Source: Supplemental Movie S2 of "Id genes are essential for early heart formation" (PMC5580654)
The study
The authors differentiate mouse embryonic stem cells with Activin A into mesendoderm progenitors, which can become endoderm or cardiogenic mesoderm. They use siRNA screens, overexpression and embryo experiments to look for genes that control this choice.

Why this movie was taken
Movies S1 and S2 are cited together, with the part of the study that transfects the progenitors at day 3 with an siRNA (for example against the Activin/Nodal receptor Acvr1b, or a control) and examines them up to about day 6. No individual caption is available, so which treatment this movie shows is unsure. The cells are probably the Kdr-eGFP reporter line. Left panel: grey, apparently transmitted light. Right panel: fluorescence of apparently the same field; green is probably Kdr-eGFP (cardiogenic mesoderm), and red is probably Foxa2 (endoderm), which the paper detects by antibody staining of fixed cells; how red was obtained in this movie is not stated. Frame interval and scale are not given.

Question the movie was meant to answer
How do the cells behave over time in this culture, and do the mesoderm and endoderm markers appear, and where?

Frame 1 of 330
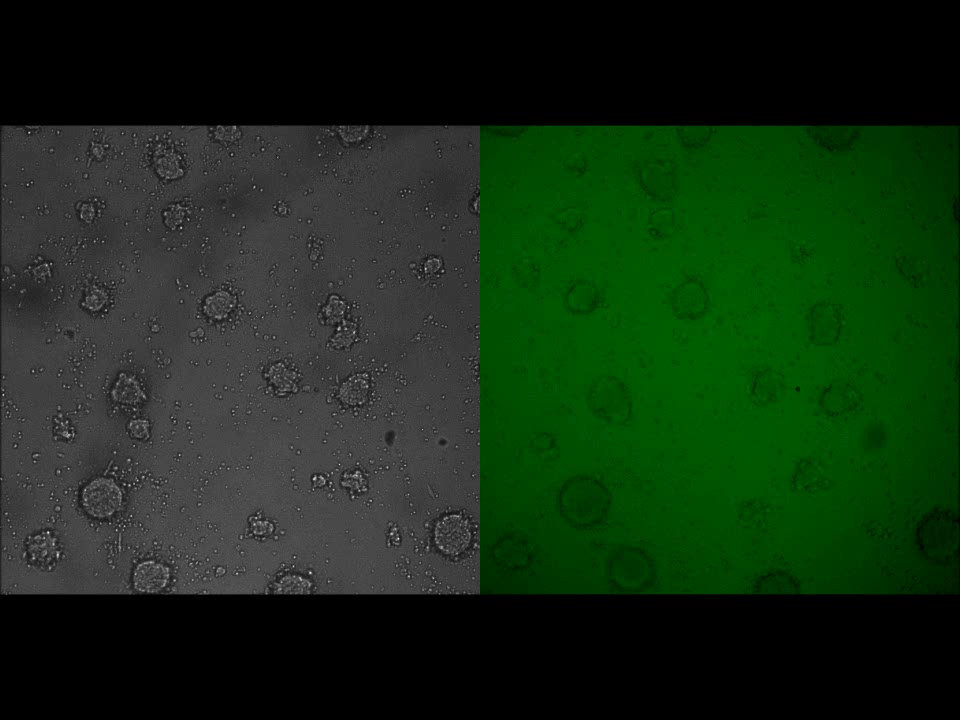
Mouse embryonic stem cells that Activin A has pushed toward mesendoderm, a progenitor state resembling the embryo's primitive streak, are poised here to choose between two fates. Activin binds receptors including Acvr1b and activates Smad2/3. In embryos and other cultures, endoderm, marked by the transcription factor Foxa2, needs strong Activin/Nodal signalling [PMC2627943, PMC11771848], while weaker signalling is thought to permit mesoderm. Cardiogenic mesoderm turns on Kdr, a VEGF receptor, which the eGFP probably reports. The experiment perturbs this choice by siRNA at about day 3; whether these cells received Acvr1b or control siRNA is unknown.

At the start, the cells are held together in separate, compact, roughly spherical aggregates of very different sizes, probably by cadherin adhesion. Many small round single cells lie between and around them; these could be unaggregated, freshly plated or dying cells, and one frame cannot tell. The aggregates have no spread skirts of cells, so they have attached weakly at most or only recently settled.

Mesoderm fate is not visibly reported yet. The aggregates are no brighter than the diffuse fluorescent background, probably from medium, and appear mainly as darker rims. Kdr-eGFP is therefore absent or below detection, as expected for progenitors before commitment. The Foxa2 channel lacks even background, so it is probably not being recorded and says nothing about endoderm.

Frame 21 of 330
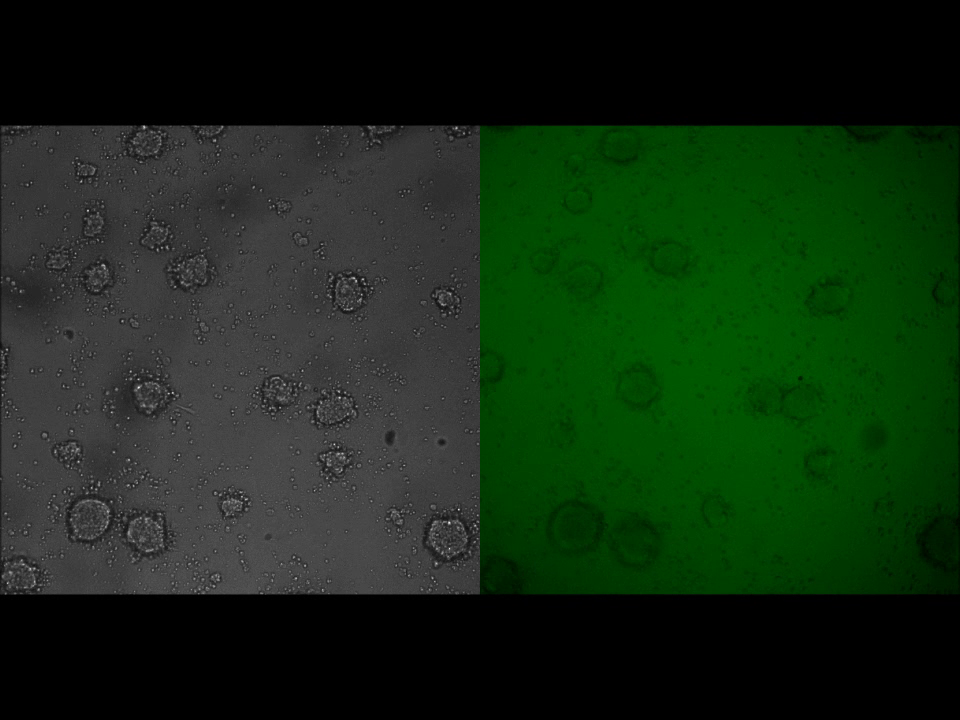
The aggregates are behaving as loose, cohesive tissues that move, meet and fuse. Several travel by up to about their own diameter, in different directions, while others hardly move, so they are at most weakly anchored. The small round cells between them mostly hold their places, so the aggregates are not simply carried by a drift of the whole culture; they probably roll or crawl individually, or are pulled or nudged by local currents.

Two touching aggregates join early into one elongated mass, which later becomes a single compact body. A small cluster also joins its larger neighbour in the lower half of the field, and another merges with the larger aggregate beside it on the opposite side. Cadherin adhesion probably zips the contacting surfaces together, while cortical tension and cell rearrangement round the product, as in other fusing spheroids. Fusion therefore enlarges some aggregates without requiring division. Many single round cells remain outside and stationary, so they are not all being rapidly recruited.

Kdr-eGFP still does not rise above background, so assembly precedes detectable mesoderm reporting. The fluorescence panel runs about five frames ahead of the transmitted-light panel, so the same aggregates appear slightly further along in it.

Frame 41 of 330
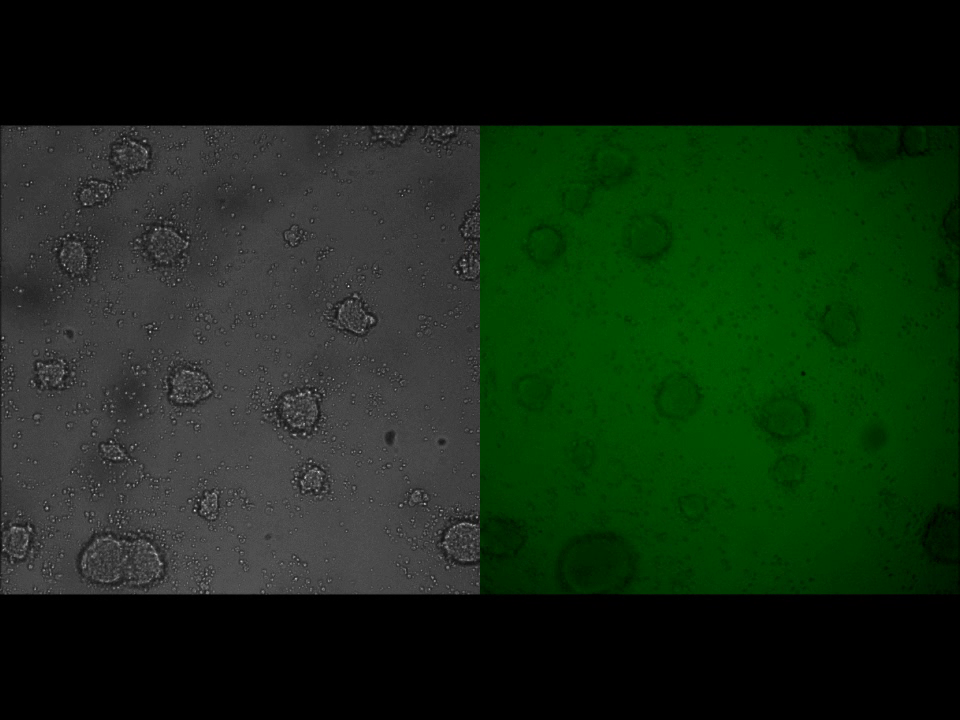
Fusion is now the main process remodelling this culture: several neighbouring aggregates coalesce, leaving fewer, larger tissues. The central pair touches, becomes one elongated mass and is nearly round roughly ten frames later, the liquid-like behaviour expected when cells exchange neighbours while adhesion and cortical tension minimise the exposed surface. Three smaller pairs toward the upper left also join, while the two largest neighbours have only just met and still keep a cleft between their lobes. Each merger probably mixes progenitors with different histories and enlarges the community sharing secreted signals such as Nodal, although its effect on fate is not visible here.

The fluorescence panel shows the same fusions at a more advanced stage, as its lead of about five frames predicts. The aggregates remain darker than the background, with no Kdr-eGFP detectable. Many single cells still lie outside, so growth here comes visibly from merging aggregates; any contribution from division cannot be resolved.

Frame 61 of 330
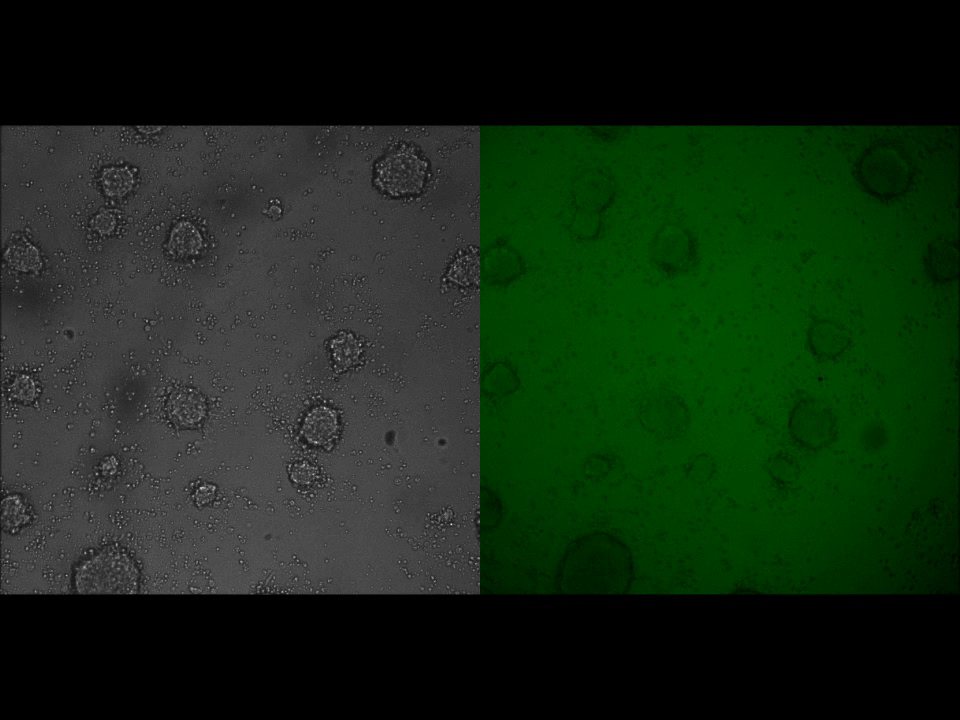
The aggregates continue to fuse and round up, and the joins run to completion. The two largest neighbours lose the cleft between them within about ten frames and form one body. A pair arriving at the upper right meets, passes through an elongated stage and is nearly round by the end, while a pair at the right edge also combines. In both larger mergers, contact spreads faster than the outline rounds, as expected if adhesion seals the surfaces first and slower cell rearrangement then relaxes the shape.

Proximity alone does not bring immediate fusion: the small aggregate below the central-right one drifts up close to it but stays distinct. Knobbly outlines also smooth in places, and one aggregate loses its side bud, probably by absorbing it. At the very end, the central-left aggregate begins to attach: its dark rim weakens and a few short processes reach out from its edge, probably protrusions gripping the dish. The others show no such spreading, and loose round cells still surround them.

Kdr-eGFP is not detectable, even in the largest fused bodies, so greater size has not yet been accompanied by visible mesoderm reporting.

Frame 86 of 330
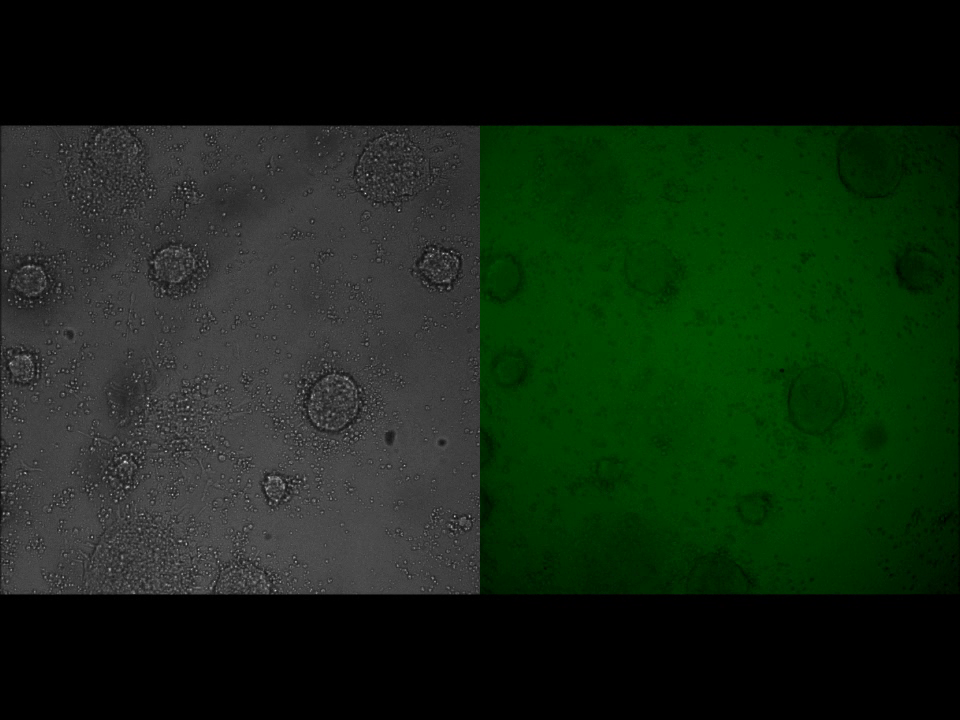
The culture is switching from fusion of loosely held spheroids to attachment: several aggregates settle and spread into flat cell sheets. The central-left one goes first, losing its rounded edge within about ten frames and becoming a broad, thin patch with slender processes at its margin. The large lower aggregate, the newly fused upper-left pair and, more gradually, the upper-right aggregate follow. Integrin adhesion and actin-driven protrusion are probably overcoming the cohesion that kept them round; an EMT-like loosening, typical of mesendoderm, could contribute. Round cells left on and around the patches may be shed or dead.

Fusion continues: the central-right pair meets, elongates and rounds, while the small neighbour below stays separate. Another small aggregate reaches the central-left patch and is apparently absorbed, just as the patch extends processes toward it.

Kdr-eGFP is not detectable, so spreading begins before visible mesoderm reporting.

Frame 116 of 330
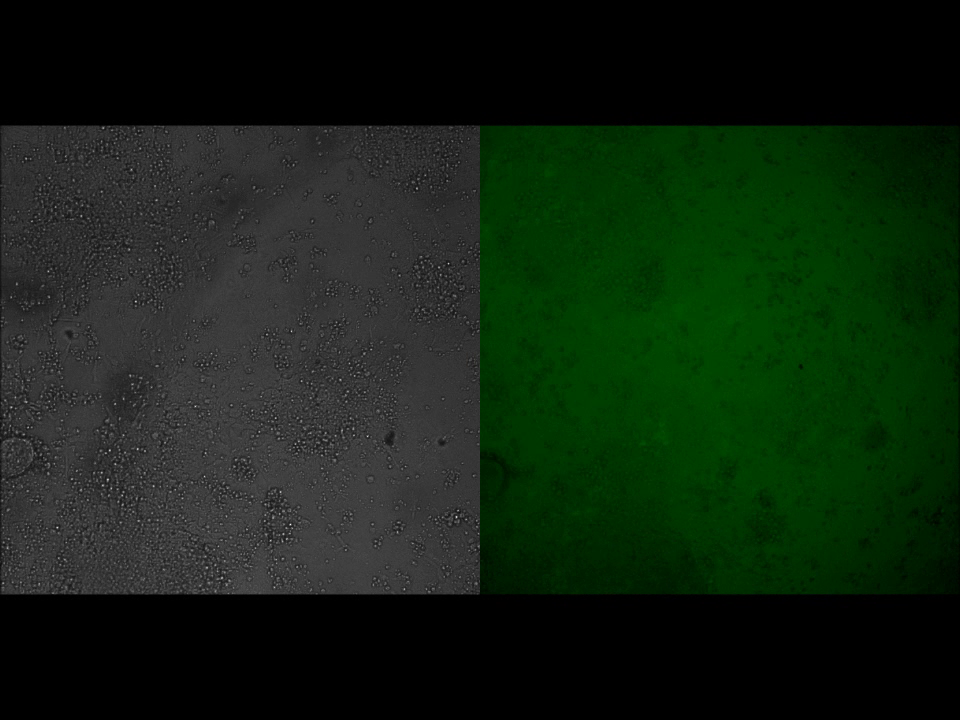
Attachment now sweeps through nearly the whole culture, turning separate spheroids into flat cell sheets. The upper-central and large central-right aggregates lose their compact outlines first. The left, upper-right, right-edge and small lower ones follow, so spreading is not simply ordered by size. Once an aggregate starts, it flattens within about five to ten frames, suggesting that adhesion to the substrate rapidly overcomes the tension that kept it round. On the left, neighbouring patches spread into one another, probably restoring contact between progenitors that had not fused while floating. One round aggregate remains at the left edge, having drifted into view. Refractile round cells persist on the sheets; some may be dying, but the frames cannot establish this.

A few faint points rise above background in the upper-left sheet and the early-spreading central-left patch. These may be the first Kdr-eGFP cells, indicating cardiogenic mesoderm, but are too weak to be sure. No Foxa2 signal is visible.

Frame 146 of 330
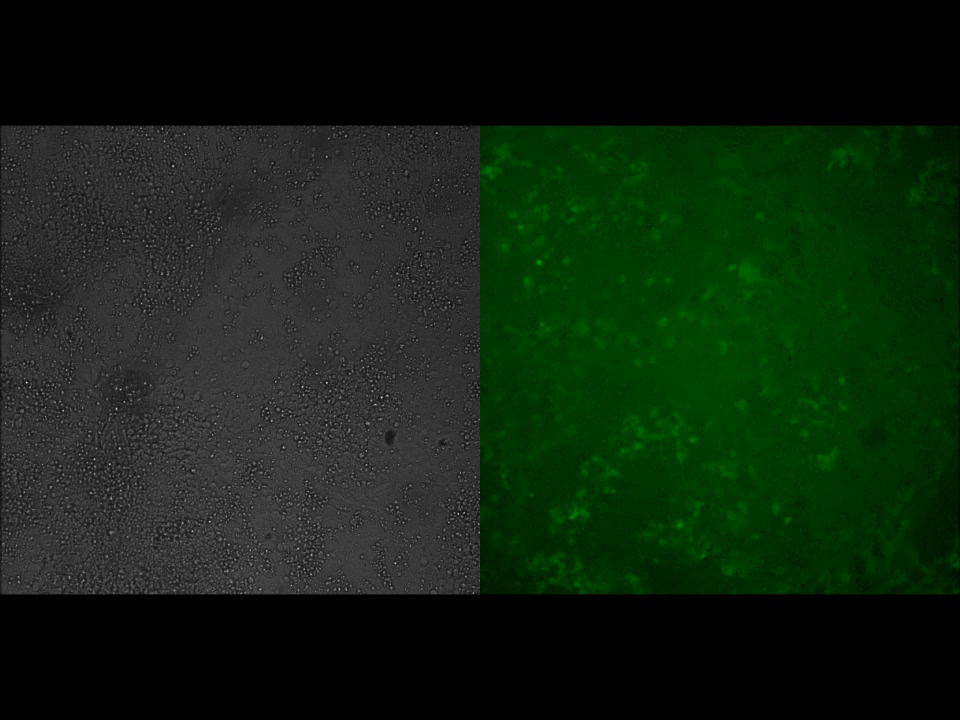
Progenitors are now switching on the Kdr reporter across the culture, the first clear sign of cardiogenic mesoderm fate. The faint points in the central-left and upper-left patches were real: they strengthen, and further clusters appear toward the lower edge, the right side and the upper-right corner. The first step, between frames 116 and 121, looks abrupt, but focus and background probably change there too, so part of that jump may be optical. After it, the Kdr-positive area climbs steadily, from about 2% to 7% of the field, as expected when cells cross a commitment threshold at different times and stable eGFP accumulates. Because eGFP must fold and mature, the promoter probably fired earlier, perhaps during spreading.

Expression is mosaic: positive cells form irregular groups and short chains, with dim cells between. Shared local signals or common descent could produce this clustering; cell division, migration and new activation cannot be separated here. In mouse embryos and stem cells, Eomes acts upstream of Mesp1 to drive the cardiac mesoderm programme [PMC10622880].

The spread cells form an increasingly continuous layer, and no round aggregate remains in view. Kdr onset alone does not reveal the siRNA, since control cells can also make mesoderm.

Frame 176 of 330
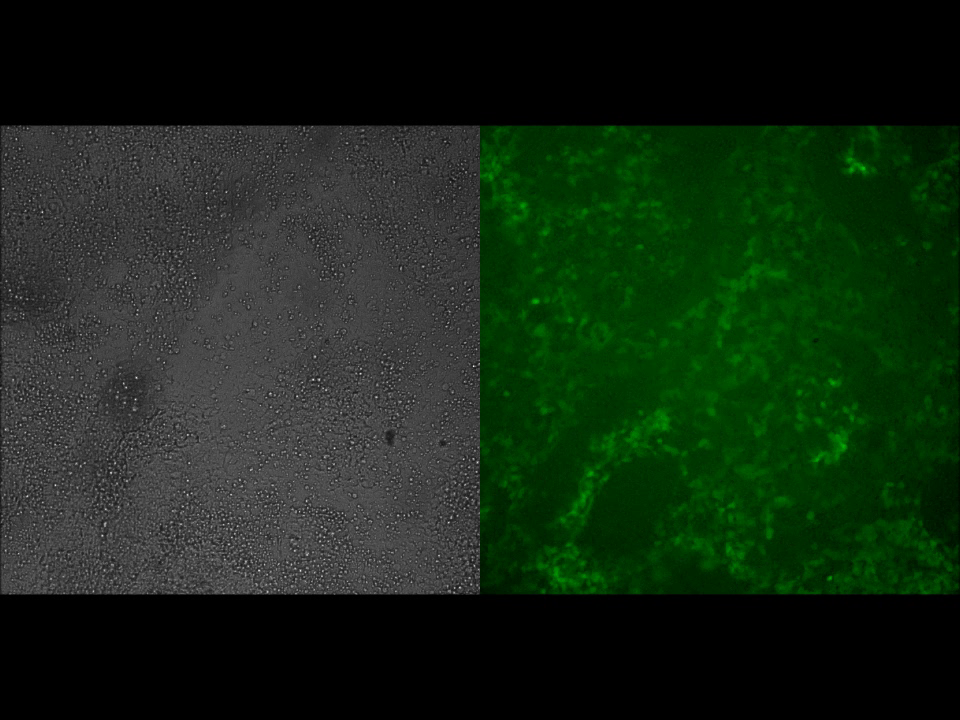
The cardiogenic mesoderm programme is spreading and becoming spatially organised: more cells turn on Kdr-eGFP, and scattered positives consolidate into bands around poorly expressing territories. The clearest case is in the lower centre, where a loose arc of cells fills in and tightens into a nearly continuous curved band beside a Kdr-negative domain, most distinctly over the last ten frames. A second, dimmer band emerges in the upper centre, and the right-hand and upper-right clusters brighten in place.

New activation and eGFP accumulation probably explain much of the brightening. The sharpening border suggests that cells also rearrange, through differential adhesion or repulsion, although signals from the negative domain could induce Kdr along its edge. No obvious cell-free gap matches that domain in transmitted light, so its cells may be endodermal, uncommitted or another mesoderm. Foxa2 is still not visible, so endoderm identity is unproven.

The layer is now nearly confluent, with round cells still dotted over it.

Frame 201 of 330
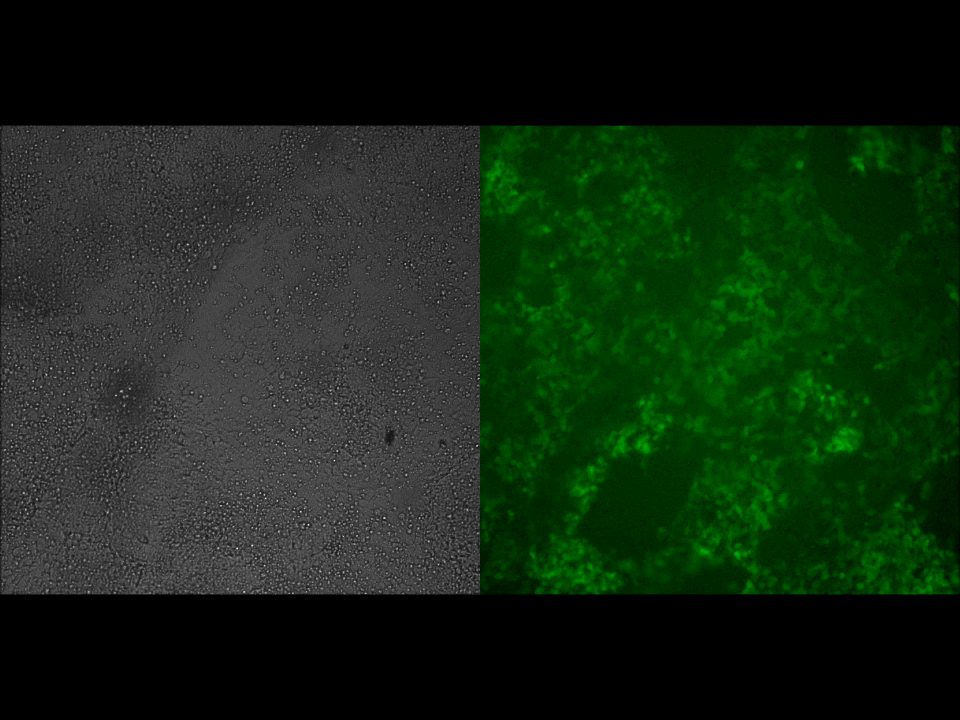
Cardiogenic mesoderm is now expanding into broad territories with sharper borders, while Kdr-poor domains persist between them. The largest gain is to the right of the lower-central negative domain, where dim, scattered cells brighten and fill in as a dense patch. That domain is now flanked by Kdr-positive cells on both sides, and a second dark domain becomes distinct beyond the patch. The upper-central band broadens into a mesh of positive cells around small dim gaps.

On the right, a loose arc of bright cells draws together into a compact cluster, mostly in the last ten frames. This favours rearrangement, probably through mutual adhesion, although new activation may contribute. The curved band, by contrast, loosens into separate segments, so its near-continuity was transient and these groups remain mobile.

Persistent negative domains mean that Kdr activation is not simply spreading to every cell. Foxa2 remains undetectable, so these domains could be endodermal, uncommitted or another lineage. The transmitted-light layer changes little.

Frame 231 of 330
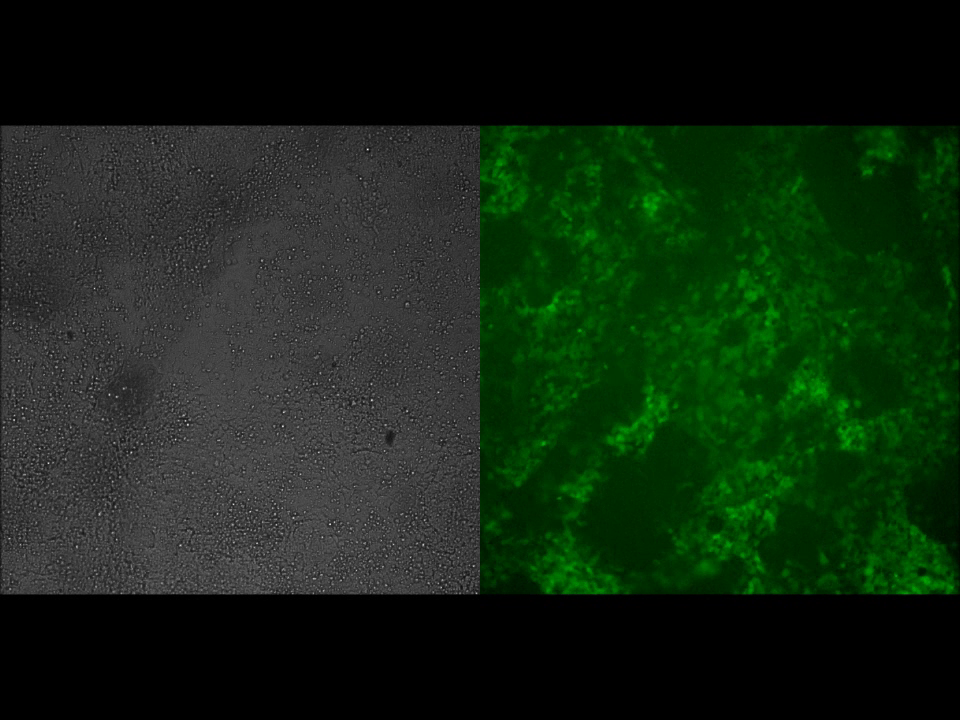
The Kdr-positive cells are now mostly sorting into territories rather than recruiting many new areas: they occupy about 19% of the field at the start and 20% at the end, after rising steeply before. Mesoderm around the right-hand clusters separates from a Kdr-poor domain beside them, whose border becomes distinct about halfway through the interval. The large lower-central negative domain also grows, by roughly 15 to 40% depending on where its border is drawn, and loses positive cells along its edges, while the positive band on its left breaks into more widely spaced groups. Expansion of the negative tissue, differential adhesion or repulsion between lineages could produce this, but local loss of Kdr expression could also contribute. One group toward the upper left does brighten late, so activation or local gathering continues.

The compact right-hand cluster loosens, tightens again, then opens into a small ring around a dim centre, so its cells keep rearranging even as the overall pattern settles. Small round Kdr-negative gaps also appear within the lower-right and upper-central territories. They may hold negative cells or lumen-like spaces; because Kdr also marks blood and endothelial progenitors, this mesh does not prove cardiac identity. The identity of the Kdr-poor domains is still unreported.

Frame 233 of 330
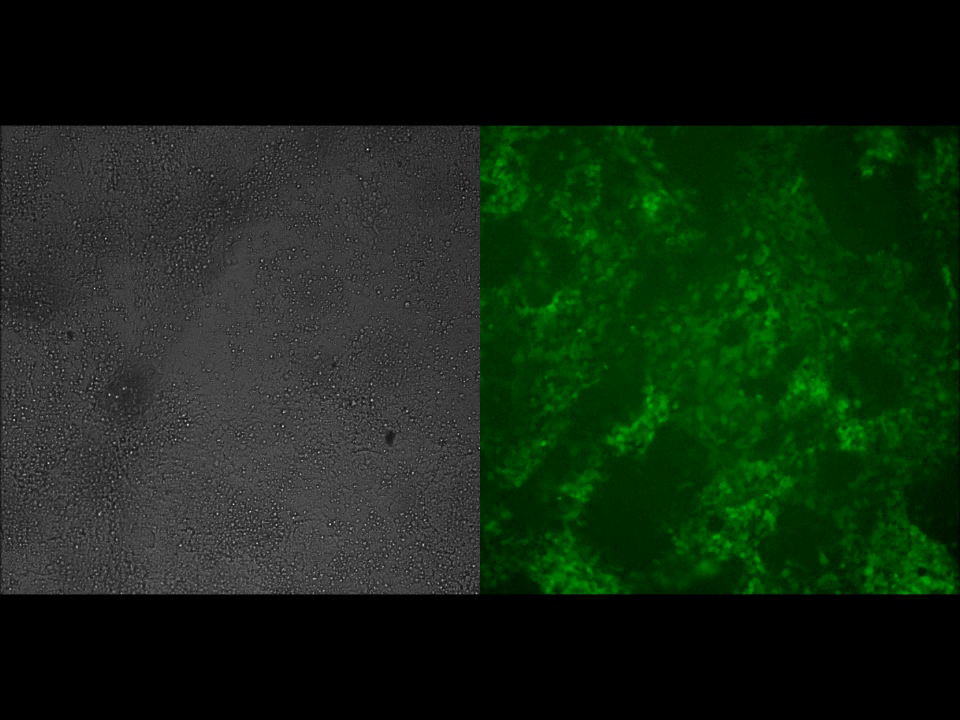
The mesoderm pattern cannot be seen to change here, because the movie is still showing the same recorded picture as in the previous note. The matching positions and brightness of the Kdr-positive groups, their dim gaps and the Kdr-poor borders therefore say nothing about how fast the cells move or exchange neighbours. The pattern is simply the last one reached: mesoderm in meshes and clusters around Kdr-poor domains, with the identity of those domains still unreported.

